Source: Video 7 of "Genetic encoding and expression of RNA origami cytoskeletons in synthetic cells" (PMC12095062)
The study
The authors design RNA tiles meant to fold as they are transcribed and to assemble into nanotubes, as a mimic of a cytoskeleton. They supply giant unilamellar lipid vesicles (GUVs, cell-free) with a DNA template, T7 RNA polymerase and α-haemolysin pores. Nucleotides (rNTPs) added outside enter through the pores and trigger transcription at 37 °C.

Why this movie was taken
It is a short recording of the vesicle interior after 6 h of transcription. Single confocal panel showing one GUV. Orange is the RNA signal: an iSpinach aptamer on the tile binds the dye DFHBI-1T (488 nm excitation). The blue/cyan outline is the membrane, labelled with DiD (640 nm excitation). The caption does not name the tile; it is probably the iSpinach tile without a membrane-binding aptamer. 14 frames, about 1 s apart; the printed clock runs from 00:00:00 to 00:00:13. Scale bar 5 µm.

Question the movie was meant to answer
How does the RNA signal inside the vesicle behave over a few seconds, in position and in shape?

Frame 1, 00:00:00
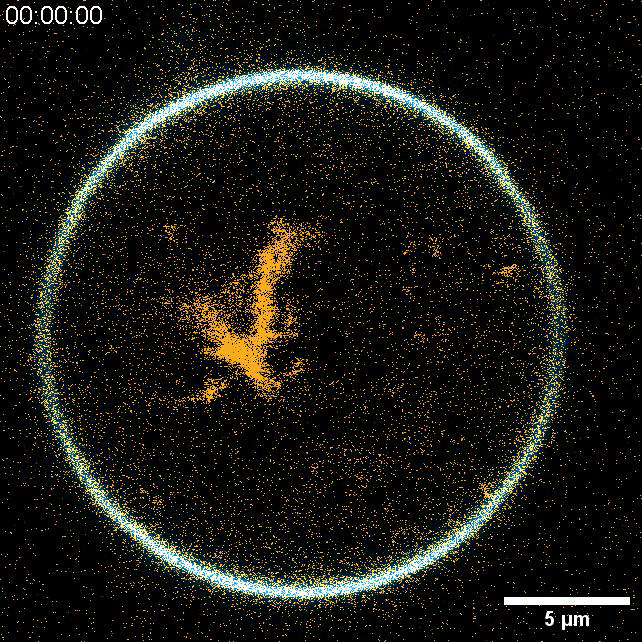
This giant vesicle is a cell-free compartment making its own RNA skeleton. Nucleotides enter through α-haemolysin pores, T7 RNA polymerase copies the DNA template, and each transcript is designed to fold as it emerges into a tile that docks with others into nanotubes. DFHBI-1T fluoresces strongly only when bound to folded iSpinach, so the RNA signal in the lumen mainly reports folded tiles, and bright regions are where they have concentrated.

After 6 h, much of the detectable RNA has condensed into one branched assembly about 7 µm long, in a vesicle about 20 µm across. Its arms, up to about a micrometre wide, meet at a dense node. A single nanotube would be far thinner than the optical limit, so each arm is probably a bundle, though blur and movement during the scan also widen it. Faint specks elsewhere may be small assemblies or parts of larger ones crossing the focal plane, and the sparse interior haze may include unassembled tiles.

The assembly lies away from the membrane in this plane, as expected without a membrane-binding aptamer. The rim is strong in the RNA channel too, but it brightens and dims exactly where DiD does, and in a companion movie of the same kind of vesicle the rim already shows it at the start of transcription. It is therefore probably bleed-through or dye in the lipid, not bound tiles. The membrane is round, with no visible deformation. With no motors supplied, the coming seconds test whether the assembly drifts, turns or flexes, chiefly under thermal forces and any flow.

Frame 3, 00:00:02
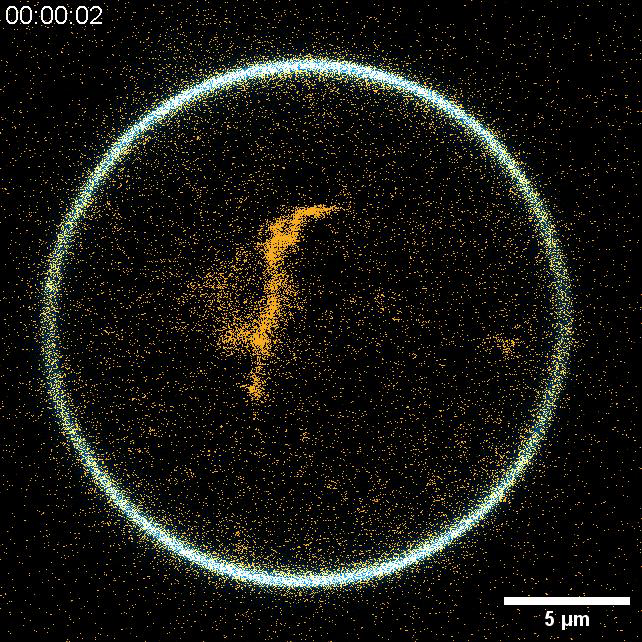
The RNA assembly is turning and probably flexing as a connected object, showing that it floats free in the lumen rather than being fixed in place. After one second, its lower side branches have mostly faded, leaving two arms joined at the node. By two seconds, the second arm is only a diffuse haze, while the main arm is a curved strand about 8 µm end to end, with a sharply focused, hooked tip and a thin extension below the node.

The second arm has most likely tilted out of the optical section while other segments moved in; loss or growth of micrometres of bundled tile in a second or two is much less likely. The main arm's tip straightens and then hooks, which suggests bending, although a rigid, already curved arm rolling into view could look similar.

The vesicle itself shifts by about half a micrometre and stays round. Relative to it, the node moves little, so reorientation dominates. Thermal motion could suffice at this size, though flow remains possible.

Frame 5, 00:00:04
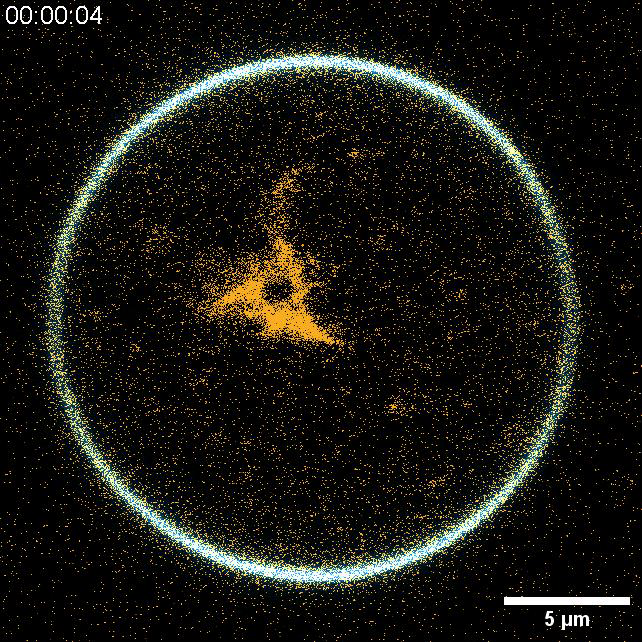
The RNA assembly keeps rolling through the optical section, and the second arm, only haze at two seconds, comes back into view at three, still joined to the node. This supports the earlier reading that it had tilted out of focus rather than come apart. The thin extension below the node dims at three seconds and is gone by four.

The larger change comes in the last second. The outer main arm blurs to a faint trail, while the node region opens into a triangle of bundles around a dark gap about 1 µm wide, with short arms to either side. The assembly is probably now seen from another angle, exposing a mesh-like junction that was edge-on before. The gap may be a closed loop of bundled nanotubes, or arms overlapping at different depths; one plane cannot decide. In a water-like lumen, thermal rotation of roughly ten degrees per second would be plausible for this size, enough to move an arm's tip out of focus. The membrane stays round.

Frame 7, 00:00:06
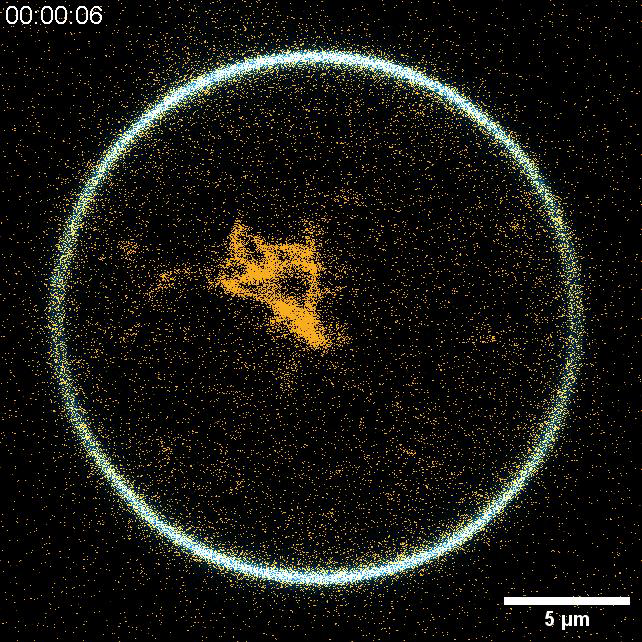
The RNA assembly is still tumbling as one connected object, and its junction now looks like a small mesh of bundled nanotubes. The dark gap persists in every frame from four to six seconds and stays close to 1 µm across, and by six seconds a second opening about half that size appears beside it. Arms crossing by chance at different depths would probably not keep one gap bordered at a steady size through this turning, so a real loop becomes more likely, though not proven.

Between five and six seconds, the lower arm steepens by roughly 15–20° and the other corners of the mesh shift in the same rotational sense. That suggests largely rigid turning, within the thermal range. The outer main arm fades in steps and is gone by six seconds, most likely having left the focal plane, while the thin extension below the mesh returns as a faint trace at five and six seconds.

Two micrometre-long rods, one near the membrane, are drawn out clearly only at five seconds; a small spot already lies close to the place of the other at four. They are probably separate small assemblies crossing the focal plane, though one sighting each cannot give their speed. The membrane stays round.

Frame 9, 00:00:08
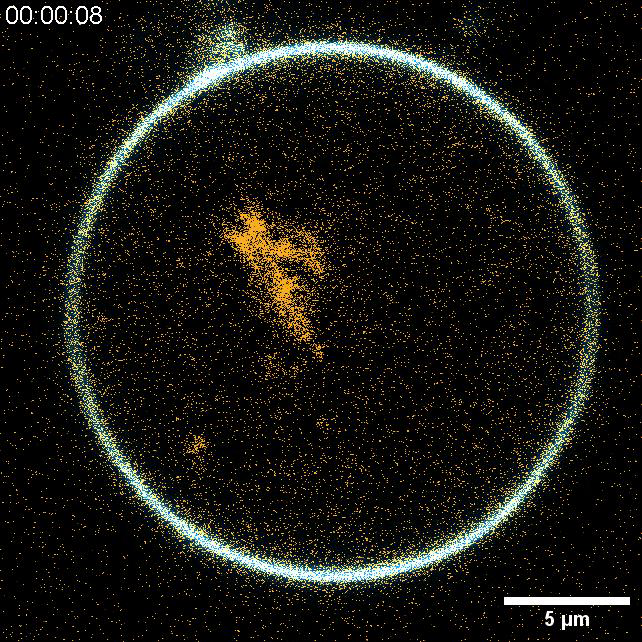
The RNA assembly keeps tumbling as one connected object, and its lower arm steepens by roughly another 15–20° by seven seconds, in the same sense as before. The thin extension, a bare trace at six seconds, sharpens at seven into a strand about 2 µm long continuous with the node, then fades to haze, which strengthens the view that bundles leave and re-enter the focal plane rather than dissolve and regrow.

The mesh gap is still enclosed at seven seconds, at about the same 1 µm, but by eight its outer side has largely faded and the whole assembly blurs into a steep strand with one diffuse side arm. The loop has most likely tilted or moved in depth. A closed loop remains plausible, but breakage or chance overlap cannot be excluded.

The round vesicle drifts about 0.7 µm. DiD-labelled material, until now at most a faint haze outside, comes into view as a streak just off the outer surface at seven seconds and lies against it by eight; it is probably a small vesicle or lipid aggregate. This hints at external flow. That material also carries some RNA-channel signal, favouring bleed-through or lipid-bound dye at the rim over bound tiles.

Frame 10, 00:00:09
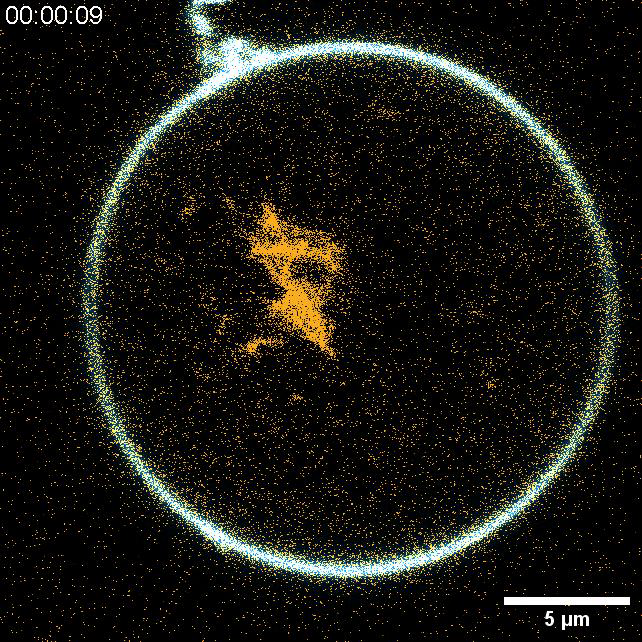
The RNA assembly is carried along with the vesicle while its mesh tilts or moves in depth back into the focal plane. The vesicle shifts by about 0.7 µm and the assembly's tips and node move roughly as far in the same direction, so it barely travels within the lumen. Its long axis hardly turns in the plane.

The mesh gap, about 1 µm across, is bordered again, though faintly on its outer side, and the arms around it sharpen. This recovery makes breakage less likely as the reason for the fading at eight seconds, and strengthens the case for a loop of bundled nanotubes. A curved rod about 1.5 µm long comes into view beside the lower arm, with no visible connection. It lies close to where the thin extension ran at seven seconds and was haze at eight, so it may be the far end of that extension, joined to the node out of plane, although a separate assembly remains possible.

Outside, the DiD-labelled material at the membrane is now bright, with an irregular strand leading away, probably lipid debris or a tether. The shared shift could reflect external flow or stage drift; the vesicle stays round.

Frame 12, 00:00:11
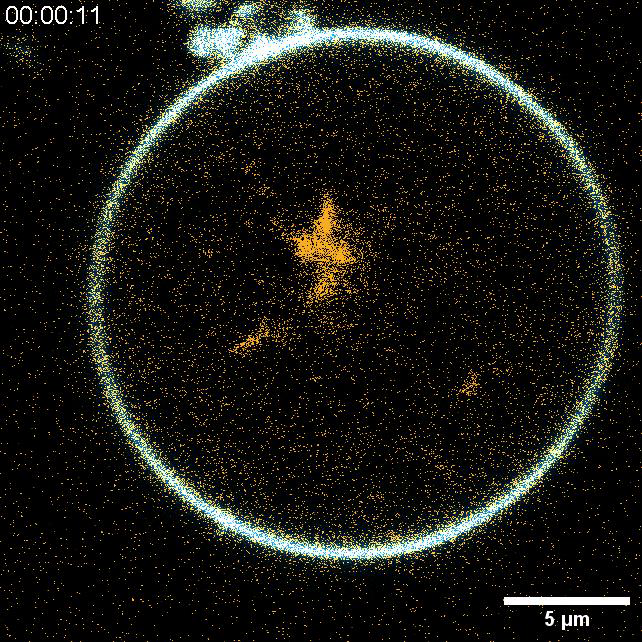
The RNA assembly now moves through the lumen as well as tumbling. Measured against the vesicle outline, its upper part travels about 1.5 µm toward the interior in two seconds and turns by roughly 20–25° in the plane, nearly all of the turn in the first second and in the same sense as before; together these carry the upper tip just over 2 µm. Thermal diffusion could plausibly give roughly 1 µm for an object this size, so tilt or some internal flow probably adds to the apparent travel.

The node and lower arm blur into haze with faint strands at ten seconds. The lower arm and mesh gap are lost from view by eleven, leaving a compact star of short arms about 4 µm long. The loop has most likely tilted or moved in depth again, though breakage cannot be excluded.

The neighbouring rod appears almost 3 µm long at ten seconds, its inner end bending toward the haze, then shorter and tilted. It stays near its place while the assembly moves, which argues against a rigid link and against uniform internal flow; a flexible tether remains possible. Lipid clumps outside rearrange, but the membrane stays round as the vesicle drifts about 0.7 µm.

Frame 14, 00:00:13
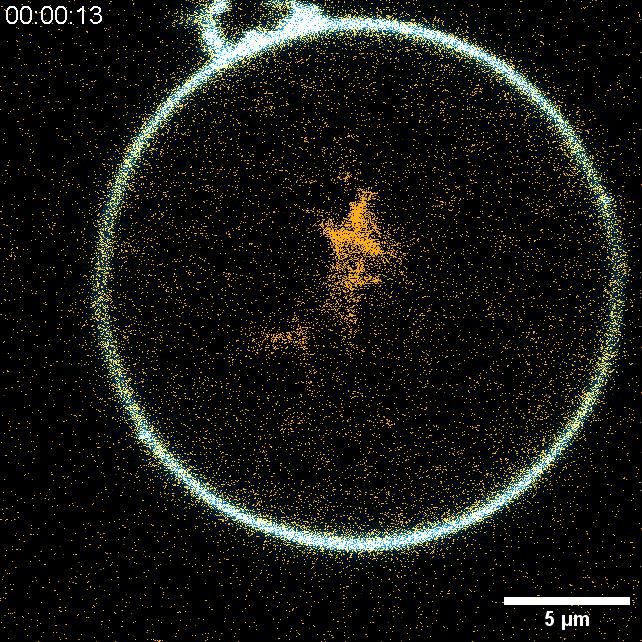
The RNA assembly keeps its form while moving through the lumen, mostly within one second. Relative to the vesicle it travels about 1 µm toward the vesicle's midline. It turns by less than 10° in the plane in the first second and largely turns back in the next, so it shows no clear net rotation. A lower crossbar and a fainter tail come into focus, restoring its visible length to about 6 µm, most likely by tilt rather than growth. The mesh gap is not clearly resolved again, so the loop remains unproven.

The neighbouring rod moves about as far in the same direction, but turns by some 15–30° while the assembly does not, before blurring. The shared travel weakens my earlier argument against a link or shared internal flow, while the separate turning still speaks against a rigid joint. A flexible out-of-plane connection or local flow now seems more likely than independent diffusion.

The material outside now shows a thin rim around a dark lumen, so at least part of it is probably a small vesicle touching the membrane, not only debris. The giant vesicle stays round, with no sign of the RNA assembly deforming it.

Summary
This cell-free vesicle, about 20 µm across, makes its own RNA skeleton. Nucleotides enter through pores, T7 RNA polymerase transcribes the template, and the RNA is designed to fold into tiles that join as nanotubes. Folded iSpinach lights DFHBI-1T.

At 0 s, after 6 h of transcription, a branched assembly about 7 µm long lay off-centre in the lumen, its arms probably bundles of nanotubes. From 0 to 8 s, it mainly tumbled and perhaps flexed. Arms faded and returned, and by 4 s a dark gap opened at the junction. From 4 to 8 s the assembly turned in one sense, by about 40° in the plane, while the gap stayed near 1 µm until it was obscured at 8 s. It was bordered again at 9 s and unresolved at the end.

The vesicle drifted about 3 µm overall, carrying the assembly with it. From 9 to 13 s, the assembly also moved about 2.5 µm across the lumen. The vesicle stayed round while lipid material, including a probable small vesicle, came into view beside its outer surface from 7 s. Thermal motion could explain much of this, with a contribution from flow. In a companion recording, a larger assembly in a vesicle that drifted only 0.3 µm in 21 s turned by just a few degrees per second.

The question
The movie answers this partly. The RNA signal is a persistent, connected object that moves freely rather than sitting fixed at the membrane. Relative to the vesicle, its position changes modestly through 9 s, then shifts toward the midline by 13 s. Its outline changes every second or so: forked at 0 s, a triangle around a gap at 4 s, a blurred strand at 8 s, a mesh at 9 s and a compact branched form at 13 s. Recurring arms and the recovered gap (8 to 9 s) favour rotation through the optical section over disassembly. One plane cannot separate tilt from bending, and 13 s is too short to judge growth.

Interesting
The junction may contain a closed loop. A gap of steady size from 4 to 7 s, and again at 9 s, suggests cross-linked bundles. The rod beside it appeared near where the thin extension had been and moved with the assembly from 11 to 13 s, but turned on its own, so any link is probably flexible and out of plane. I am moderately confident of a loop, less so of the link. Fast volumetric imaging would test both.

RNA-channel haze is denser inside the vesicle than outside in all frames. Folded tiles or small oligomers may be retained alongside the assembly. However, in a companion movie the lumen is already brighter than its surroundings at the start of transcription and roughly doubles by 4 h, so part of the haze is probably background. I am confident of the difference, less so of its cause. Template-free vesicles and fluorescence correlation spectroscopy would help.

The rim is brightest at two opposite poles in both the DiD and RNA channels, with nearly identical profiles. Dye aligned in the membrane under polarised excitation could explain the poles; such orientation-dependent excitation is established for the related dye DiI in giant vesicles (PMC7881160). The match, and a similar rim at the start of transcription in the companion movie, favour bleed-through or similarly aligned dye in the lipid over bound RNA. My confidence is moderate because the display is compressed. Single-dye controls and rotated polarisation would test it.

